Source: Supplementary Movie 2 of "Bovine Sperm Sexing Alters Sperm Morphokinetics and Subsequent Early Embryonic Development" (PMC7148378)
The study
The authors compare semen from the same Holstein-Friesian bulls before and after sex sorting (flow cytometry with the DNA dye Hoechst 33342). They measure sperm movement, then fertilise cow oocytes in vitro with sexed or conventional sperm and follow early development by time-lapse imaging.

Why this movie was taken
It is an example from the sexed-sperm group. After overnight incubation with sperm, presumptive zygotes were stripped of cumulus cells and placed singly in small culture wells in an EmbryoScope time-lapse incubator (38.8 °C, 6% CO2, 6% O2). The movie shows one specimen in one well (label "Well 7"), in a single greyscale panel without fluorescent markers. The printed clock runs from 25.3 h to 72.5 h; the paper gives its times as hours after insemination, so the clock probably does too, but this is not stated for the movie. With 203 frames, that averages about 14 min per frame. No scale bar is given.

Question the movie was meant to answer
How does an embryo derived from sexed sperm develop over this period, and what happens to its cells?

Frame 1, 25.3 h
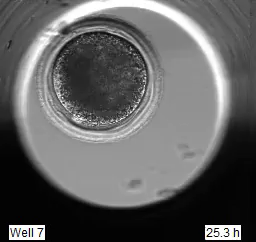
The specimen is a presumptive bovine zygote: a single large cell inside its zona pellucida, the glycoprotein coat that sperm must cross and that later holds the blastomeres together. If fertilised, it contains a maternal and a paternal pronucleus, which replicate their DNA, move together and enter the first mitosis. In cattle the sperm also brings the centrioles that help organise this process. Cleavage then divides the egg's cytoplasm into smaller cells without growth, relying mostly on stored maternal RNA and protein until the major activation of the embryonic genome at about the 8- to 16-cell stage. The movie can therefore show whether a sexed-sperm embryo cleaves on time and evenly, though one specimen cannot show that sorting caused any fault.

At 25.3 h the cell is still undivided, with a smooth, round outline and no furrow. If the clock counts from insemination, it is near the usual time of first cleavage. Its dark centre fits the abundant lipid droplets of bovine eggs, with a more granular rim of cytoplasm. That lipid probably hides any pronuclei, and I cannot identify a polar body with confidence in the narrow perivitelline space, so fertilisation is not yet proven; division would support it, although parthenogenetic activation can also cause cleavage.

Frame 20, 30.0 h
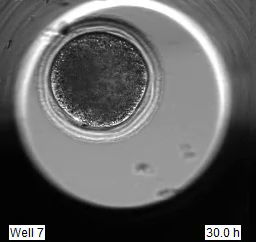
The zygote is still in its first cell cycle at 30.0 h: the cortex stays smooth at every time sampled, with no furrow or fragmentation. The cytoplasm has been reorganising, though. The dark, lipid-rich mass was sharply set apart from the granular rim at 25.3 h, but it gradually loses its edge, and by 30.0 h fine granules are spread more evenly through the cell. Microtubules and their motors probably drive this by moving lipid droplets and organelles as the pronuclei come together or mitosis approaches. A slight rotation or focus shift could contribute, and no nuclear event is visible through the lipid.

The cortex is also slightly flattened beside a small dark body in the perivitelline space, perhaps a polar body or its remnant, but I cannot confirm this.

If the clock counts from insemination, first cleavage of bovine IVF embryos commonly falls at about 24 to 32 h. This cell is therefore towards the later part of that range but not clearly arrested, and fertilisation remains unproven.

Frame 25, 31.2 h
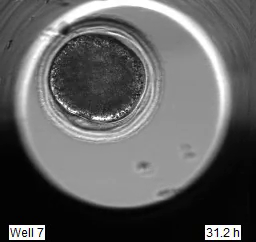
The zygote has probably begun its first cytokinesis. Until 31.0 h it stays round and close to the zona, while its darker and paler cytoplasm continue to mix. Then, within a single interval of about 14 min, the cortex pulls away from the zona on two roughly opposite sides. The cell becomes slightly oval, with a shallow indentation where it was already flattened.

A change this fast suggests contractility rather than slow organelle transport. At anaphase, the spindle normally activates RhoA at the cell equator, where actin and myosin II assemble a contractile ring; the flattened sides may mark that plane. The displaced fluid would widen the perivitelline space, where a pale, flattened body now shows beside the indentation, possibly a polar body or a remnant of one.

No furrow crosses the cell and no spindle is visible, so a general cortical contraction or shrinkage remains possible. Two separate blastomeres would settle it.

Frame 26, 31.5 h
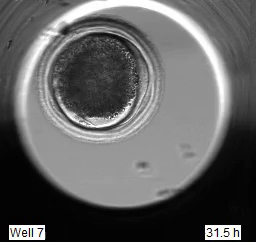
The zygote is changing shape quickly, but still shows no complete furrow. In about 14 min, the lipid-rich cytoplasm has drawn inward, most clearly on two sides. It leaves a smooth, granule-free crescent inside a sharp outer edge where the indentation was, and a paler gap on a neighbouring side. The indentation has been replaced rather than deepened, which weakens my earlier suggestion that the flattened sides marked the division plane.

Actomyosin contraction probably still drives this. During cytokinesis, a tense cortex can squeeze clear cytosol into broad bulges where the membrane is weakly anchored, while lipid and organelles stay behind. The fine oblique line in the crescent could be a membrane fold, the edge of such a bulge, or the small body seen earlier. Alternatively, the cell has simply shrunk and the clear zones are perivitelline fluid. A furrow tilted toward the viewer could also be hidden by the lipid, so division remains unproven.

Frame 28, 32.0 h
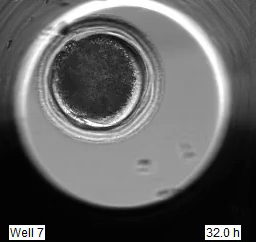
The zygote's cortex is still contracting unevenly, and the activity has shifted to the opposite side of the cell. By 31.8 h the cell is rounder and has drawn back from the zona opposite the clear crescent. By 32.0 h a small, granular lobe, bounded by shallow notches, pushes into that gap. Meanwhile the crescent narrows as granular cytoplasm moves back toward the edge.

Such a local bulge is probably a bleb: actomyosin raises the pressure inside the cell, and cytoplasm pushes out where the cortex is weak. In other dividing cells, blebs can release pressure during cytokinesis, usually near the poles. Here the granules inside the lobe suggest that organelles entered with the fluid. One of the notches could instead be the start of a furrow, or the lobe an early cytoplasmic fragment.

The partial refilling of the crescent favours shifting cytoplasm over simple, lasting shrinkage, although rotation could contribute. No furrow spans the cell, so cleavage remains unproven.

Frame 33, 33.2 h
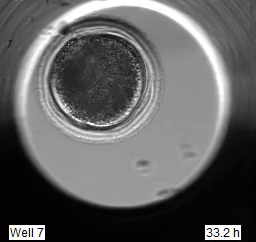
The zygote has relaxed back to a single round cell without dividing. The granular lobe loses its notches and merges into the outline by about 32.5 h, as expected of a bleb: actin and myosin II rebuild a cortex under the bulging membrane and pull it back. A separated fragment would have stayed apart. Granular cytoplasm also spreads back into the clear crescent, mostly by 32.7 h, and the cell again nearly fills the zona. This recovery argues against lasting shrinkage or lysis. A darker lipid-rich area persists to one side of a paler, granular centre, but no nucleus can be seen.

My 31.2 h suggestion that cytokinesis had probably begun now looks doubtful. The episode could be a cortical contraction before division, or an attempted cleavage that failed. If chromosomes had already separated, failure would leave two nuclei in one cell, but the lipid hides this. If the clock counts from insemination, first cleavage is now somewhat late.

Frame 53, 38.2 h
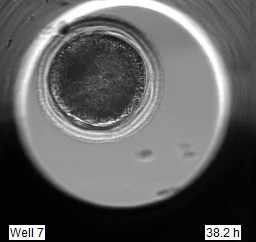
The cell is still undivided five hours after its contractile episode, and its cortex has gone quiet: no bleb, notch or furrow appears in the times sampled. Inside, slow reorganisation continues. The lipid-rich area stays to one side, while the paler, finely granular centre becomes broader and more distinct, and by 38.2 h granular cytoplasm lies closer to the zona around much of the rim. Such gradual change suggests organelle transport or settling rather than contraction, and the intact outline argues against lysis.

A calm cortex fits interphase. If the 31–33 h episode was a failed cytokinesis, the cell may now be copying its DNA with two nuclei and extra centrosomes, which would favour a later division straight into three or more cells. Bovine second cycles often last roughly 8–10 h, so renewed contractility near 40–43 h would support this. Alternatively, it is a delayed zygote or an unfertilised egg. If the clock counts from insemination, first cleavage is now clearly late.

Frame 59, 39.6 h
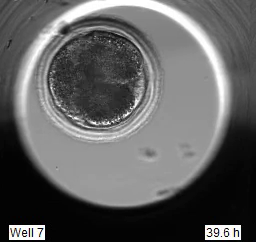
The cell has become contractile again and is probably starting to cleave. Its cortex stays calm until about 39.1 h. By 39.4 h the lipid-rich area is less distinct and one side flattens slightly. By 39.6 h granular cytoplasm has drawn back there, leaving a clear crescent, and a pale line runs inward from that side between two darker lipid-rich masses. A third granular area lies on the opposite side.

The line is probably a furrow, where an actomyosin ring pulls membrane inward and pushes lipid aside. This is stronger evidence for division than the 31–33 h episode, when no line split the cytoplasm. The roughly 8 h gap fits a cell cycle following failed cytokinesis, slightly ahead of my 40–43 h estimate, but a delayed first division is equally possible. The three areas hint at a split into more than two cells, as extra spindle poles could cause. However, no boundary yet crosses the whole cell, and the earlier contraction reversed, so completion is unproven.

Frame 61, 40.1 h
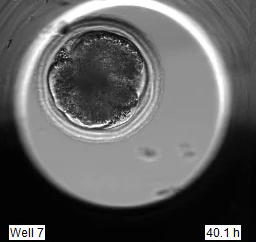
The cell's contraction has spread from one side to most of the cortex, and it may be cleaving directly into more than two blastomeres. By 39.9 h a notch has formed roughly opposite the pale line, with a small, coarsely granular lobe beside it. By 40.1 h the outline is scalloped: further shallow indentations separate broad bulges, several with clear margins where lipid-rich cytoplasm has drawn inward.

Actomyosin is probably tightening at several sites, squeezing clear cytosol outward between them. Several furrows could form if extra or unfocused spindle poles divided the cortex into more than two domains. Such multipolar first divisions are common in bovine IVF zygotes, about a third of those that cleaved in one series (PMC9528162). Widespread blebbing, or early fragmentation without proper chromosome separation, would look similar at this stage.

The pale line has become shorter and more diffuse instead of crossing the cell, so it alone does not prove a furrow, although a tilted one could be hidden by the lipid. Indentations that deepen and meet would indicate cleavage. A return to a round outline would not exclude it, because bovine blastomeres flatten against each other between divisions.

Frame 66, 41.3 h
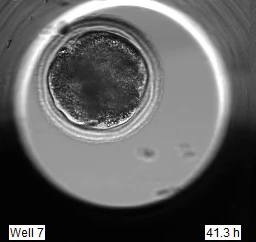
The cell's contractile episode is subsiding, but its cortex keeps marks that it did not have before. From 40.4 h onward the bulges flatten and granular cytoplasm spreads back into much of the clear rim. The coarse lobe merges with the outline by about 41 h, so it was probably a bleb rather than a separate fragment. Relaxation takes about an hour, slower than the onset, as expected if myosin activity fades while the cortex is rebuilt.

Unlike at 33.2 h, a notch remains near the former lobe and an indentation persists elsewhere. A small dark body lies in the perivitelline gap, perhaps a polar body or fragment. Faint lines near opposite sides, most visible at 41.1 h, could be membranes between closely packed blastomeres, but they do not join and fade by 41.3 h.

Flattening does not by itself mean that cytokinesis failed: in a normally developing embryo from the same study, the two new blastomeres also pressed together into an almost round outline. The lasting notches therefore make a cleavage hidden by lipid at least as likely as a second failed one. Repeated contraction in an unfertilised or arrested egg is a further possibility.

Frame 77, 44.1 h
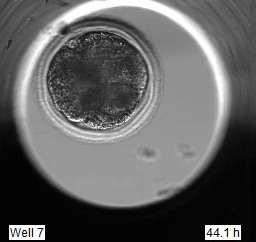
The specimen has relaxed and again nearly fills its zona, but it may already be several blastomeres pressed together. Between 41.3 and about 42.6 h the remaining indentation grows shallower and granular cytoplasm refills most of the clear rim. After that the outline hardly changes, which fits falling myosin activity and a rebuilt cortex, as in interphase. Two marks of the contraction remain: a small notch holding a pale, granular body, and a thin, bright sliver at the old indentation. They could be grooves between blastomeres, a polar body, a fragment or a membrane fold.

Inside, the dark lipid forms an irregular band with patches separated by paler cytoplasm, unlike the single eccentric mass before the contraction. From about 43.3 to 44.1 h a pale line and arc partly enclose one patch toward the lower flank. That arrangement would suit a separate blastomere, although several nuclei or microtubule asters in one cell could also partition the lipid, and none is visible.

The two episodes began about 8 h apart, close to one early bovine cell cycle. That would fit a cell-cycle clock, but two events are too few to establish a rhythm or to show that cytokinesis failed.

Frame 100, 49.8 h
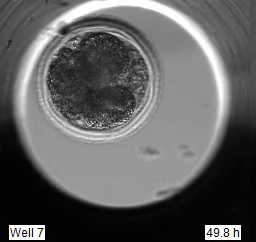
The embryo now shows separate, uneven compartments, and one of them may be starting to break down. It stays nearly round until about 47.2 h, with the two old notches in place. Between 47.2 and 48.2 h the notches sharpen and a lipid-rich lower lobe stands out with a distinct edge. By 49.8 h at least three dark lobes are visible, separated by clefts that have lasted nearly two hours. This favours real membranes, probably blastomeres of a multipolar or uneven cleavage, over transient blebs.

The change is not a third contractile burst like those at 31 and 39 h, because overall movement never rises much above its level in the preceding calm hours. It declines instead: from about 48 h the granules shift progressively less between frames, as if transport were failing. At the same time the flank between the upper and lower lobes turns pale and coarsely textured, with sparse granules reaching toward the zona, while neighbouring lobes grow darker and rounder. A blastomere losing its membrane integrity and spilling its contents would look like this. Lipid-poor cytoplasm or anucleate fragments are alternatives.

Because the clefts include old notch sites, tightly packed blastomeres may already have been present at 44.1 h. No nuclei are visible.

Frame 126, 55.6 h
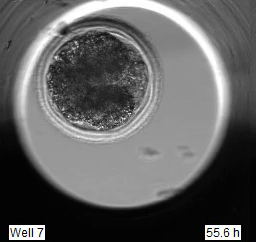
The embryo's compartments persist, but its cytoplasm has nearly stopped moving, which suggests that it is failing rather than resting. From about 50.7 h a pale curved line sharpens between the upper lipid-rich lobe and the lipid-poor flank, meeting the edge of the lower dark lobe. It stays in place through 55.6 h, so it probably marks apposed membranes of at least three compartments. Without visible nuclei, I cannot tell blastomeres from anucleate ones, which are common after multipolar division in cattle (PMC9528162).

Granules hold almost the same positions between frames at about 52 to 54 h. In the calm period at 33 to 38 h the outline was just as quiet, yet granules kept shifting. An ordinary interphase therefore fits poorly; falling ATP, stalled motors or a stiffening cytoplasm would explain it better, and the pale flank may already be a lysed blastomere.

From about 54 h slow change returns. Between 54.7 and 55.6 h the upper notch fills with granular cytoplasm, the outline becomes rounder and the lower lobe loses its sharp edge. Lower cortical tension, or swelling of compartments whose membranes no longer control ion and water balance, could do this; renewed adhesion or fusion is also possible.

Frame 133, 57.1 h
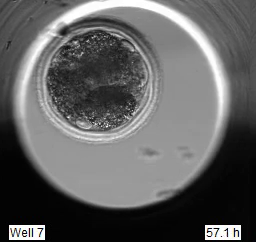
The embryo is swelling out clear blebs at several places, more likely a sign of failing membranes than of a new division. From about 56.2 h a clear, granule-free oval body swells at the lower notch. By 56.7–57.1 h a second clear pocket with a sharp outer edge has opened at the upper cortex, and a smaller one lies beside the lipid-poor flank. The dark, granular area also spreads by about 4% from 55.6 to 57.1 h.

Healthy cells bleb when actomyosin pressure detaches membrane from a weak cortex, and such blebs are soon pulled back. Injured cells also form large, clear blebs when ATP falls and water enters, because the cortex can no longer hold the membrane. The near-standstill of granules two to four hours earlier favours the second reading, though renewed contraction, anucleate fragments or an old polar body coming into view remain possible.

The lower lipid-rich lobe regains a sharp edge, and the pale line along its upper border is still visible, while the part of the line running toward the flank fades after about 56.0 h. The boundary between upper and lower compartments therefore persists, but the one with the pale flank has shifted, tilted or broken down. No new complete division is visible.

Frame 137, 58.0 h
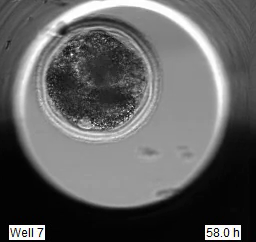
The embryo's contents are rearranging abruptly throughout, as compartments probably begin to lose their integrity. The upper clear pocket and the smaller one beside the pale flank are mostly gone by about 57.6 h and 58.0 h. The oval body at the lower notch persists, but its outline is softer and its content more textured.

Much of the change comes after 57.6 h. Within two intervals the broad lipid-rich mass breaks up: by 57.8 h a pale, granular strip runs inward from the upper flank, and by 58.0 h it separates a lateral lipid-rich area from a rounder central one, with the lower lobe as a third. Every part of the cytoplasm shifts at once, about as much per frame as in the contraction at 39–40 h. The lower lobe's sharp edge blurs.

A furrow or a spindle-driven lipid movement could open such a strip, but no rounded daughter cells with clean edges result. After hours of almost motionless cytoplasm and then blebbing, fluid entering through leaking membranes and pushing contents aside is more likely. A last contraction of still-living compartments is the main alternative. No continuous new membrane or nucleus is visible.

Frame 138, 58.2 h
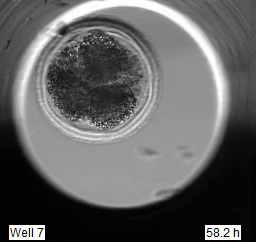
The embryo's compartments appear to lyse. Within about 14 min granular cytoplasm draws inward around much of the rim, leaving clear margins beneath the zona, widest on the upper flanks and at the lower notch. The dark, granular area shrinks by about 5% in that single interval, after it had spread while the blebs formed. The oval body at the lower notch gives way to a flat, clear space, and no sharp bleb edge remains.

The texture of the border argues against simple contraction. In the living cell a smooth, dark outline bounded every bulge, even when granules had withdrawn from it. Now much of the granular mass ends in a ragged edge of separate granules, and streaks of granules reach toward the zona beside the pale flank. Ruptured plasma membranes would let clear cytosol mix with perivitelline fluid and leave a condensed mass of lipid and organelles, which fits this picture. Strong contraction of intact compartments is less likely but not excluded.

A thin, sharp line still follows the upper edge of the lower lipid-rich lobe. It probably marks apposed membranes or their remnants, which could outlast lysis. With no nuclei visible, blastomeres remain indistinguishable from anucleate compartments.

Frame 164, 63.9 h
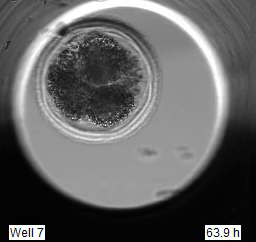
The embryo has become motionless, as expected of lysed or dead blastomeres. Most of the remaining change is over by 59.1 h: the lower lipid-rich lobe rounds slightly and the pale curved line above it brightens. After about 60 h the lobes, notches and even coarse granule clusters stay almost exactly in place, and consecutive frames match nearly perfectly. The curved line and the granular strip on the upper flank persist too, so they now mark fixed boundaries or membrane remnants rather than active furrows.

The clear margins do not refill, unlike those at 33 and 41 h, when granules flowed back within an hour or two under a living cortex. Fluid around condensed, lysed cytoplasm fits better than broad blebs or a lasting contraction.

A calm interphase is an unlikely explanation. In this cell's own quiet period at 33–38 h granules kept shifting, and an uncleaved egg or zygote from the same study also kept its granules moving although it never divided. Cell-cycle arrest alone therefore does not stop this motion; loss of ATP and of membrane integrity would. Without a viability dye, a deeply depleted but still sealed compartment cannot be excluded. No nuclei are visible.

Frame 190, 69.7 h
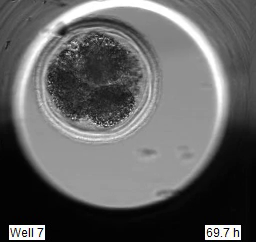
The embryo is probably dead: nothing moves inside it, and the lobes, notches and clear margins stay almost unchanged from 63.9 to 69.7 h. No contraction interrupts this stillness, which is sampled about every 13 min, so an event of the kind seen at 31 or 39 h would not have been missed.

Even coarse lipid clusters on the upper flank keep their places for hours. In a living interphase embryo, motors and cytoskeletal flow would normally shift them, so this goes beyond a paused cell cycle. With the ragged granular border and the clear margins that never refilled, it fits lysed blastomeres whose lipid and organelles have set in place. The mass holds its shape without a working cortex, probably because the contents have coagulated and the zona encloses them.

The curved line still separates the upper and lower compartments, so the remains of that boundary are stable. If the clock counts from insemination, embryos in another bovine series that later formed blastocysts reached 5–8 cells at about 48.5 h on average (PMC10036495). This one had only a few uneven compartments when it failed, with no visible nuclei to prove they were all true blastomeres. The cause, including any role of sorting, cannot be read from it.

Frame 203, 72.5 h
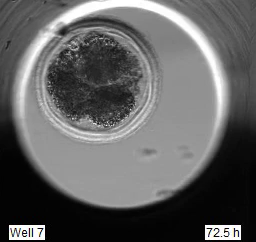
The embryo stays motionless to the end of the movie, with no new division or contractile wave. The curved boundary, the lower notch and the coarse lipid clusters on the upper flank hold their places from 69.7 to 72.5 h. At most, the lipid-poor flank becomes slightly more scalloped beside the boundary, and the darkest lipid in the lower compartment becomes a little less extensive. These slow changes fit passive settling or decay better than active transport, and the clear margins around the granular mass remain open.

Taken together, the movie suggests a late and abnormal first division that ended in death. The zygote contracted and relaxed at 31–33 h, contracted again at 39–41 h and probably split then into several uneven compartments. From about 48 h its cytoplasm slowed and one flank turned pale; after blebbing at 56–57 h the compartments apparently lysed around 58 h. Failure before the usual major genome activation would be consistent with faulty chromosome segregation, anucleate blastomeres or a poor egg, but this specimen cannot show which, or whether sorting contributed.

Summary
A bovine zygote normally cleaves its large, lipid-rich cytoplasm without growth, using maternal stores and coordinating chromosome separation with an actomyosin furrow. Here that process went wrong and the embryo died. The cell was undivided at 25.3 h. It contracted and blebbed at 31.2–32.0 h, then was round again by 33.2 h with no lasting furrow. A second contraction (39.4–41.3 h) scalloped the cortex and left notches, so it was probably a late, uneven cleavage into several blastomeres, which then pressed together. Distinct lobes stood out from 47–48 h, while one flank turned pale and coarse. Granule movement declined from about 48 h and almost stopped at 52–54 h. Clear blebs swelled at 56–57 h, and at 57.8–58.2 h the contents rearranged and drew in, probably as the blastomeres lysed. After about 60 h nothing moved. Fertilisation, nuclei and ploidy were never visible, so the cause is an inference.

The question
The movie answers the question well for this one specimen: it developed abnormally, produced no clear, even two-cell stage, and ended in lysis. The study's own caption describes it as a sexed-sperm embryo undergoing blastomere lysis. The 33.2 h frame shows a single round outline after the first contraction; 49.8 h shows several lobes and a pale flank; 58.2 h shows the granular mass withdrawn from the zona with a ragged edge, and 72.5 h the same remains. The frames cannot tell nucleated blastomeres from anucleate ones, nor time each rupture exactly. One embryo cannot show an effect of sorting: another sexed-sperm embryo in the study developed to a blastocyst.

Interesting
1. The 31–33 h contraction reversed without division, as did a similar one near 31.5–35 h in an uncleaved specimen from the same study. Strong movement of the egg membrane before first cleavage ("ruffling") is associated with slow cleavage and fewer blastocysts in cattle (PMC10036495). It may be driven by the cell-cycle clock without a working spindle; my confidence is moderate. Live imaging of labelled histone and a CDK1 reporter would test it.

2. Several lobes emerged after the 39–41 h contraction. A multipolar first division would explain this, and in cattle it often produces genome errors and anucleate blastomeres (PMC9528162). Fragmentation would look similar, so my confidence is low to moderate. Labelled tubulin, membrane and DNA would separate these.

3. Granules slowed from 48 h, some ten hours before the probable general lysis, whereas an uncleaved specimen kept its granules moving. This could mean that ATP failed first and membranes later; I am fairly sure of the order, unsure of the cause. ATP and mitochondrial-potential sensors with a viability dye would test it, in embryos from sexed and conventional sperm of the same bulls.

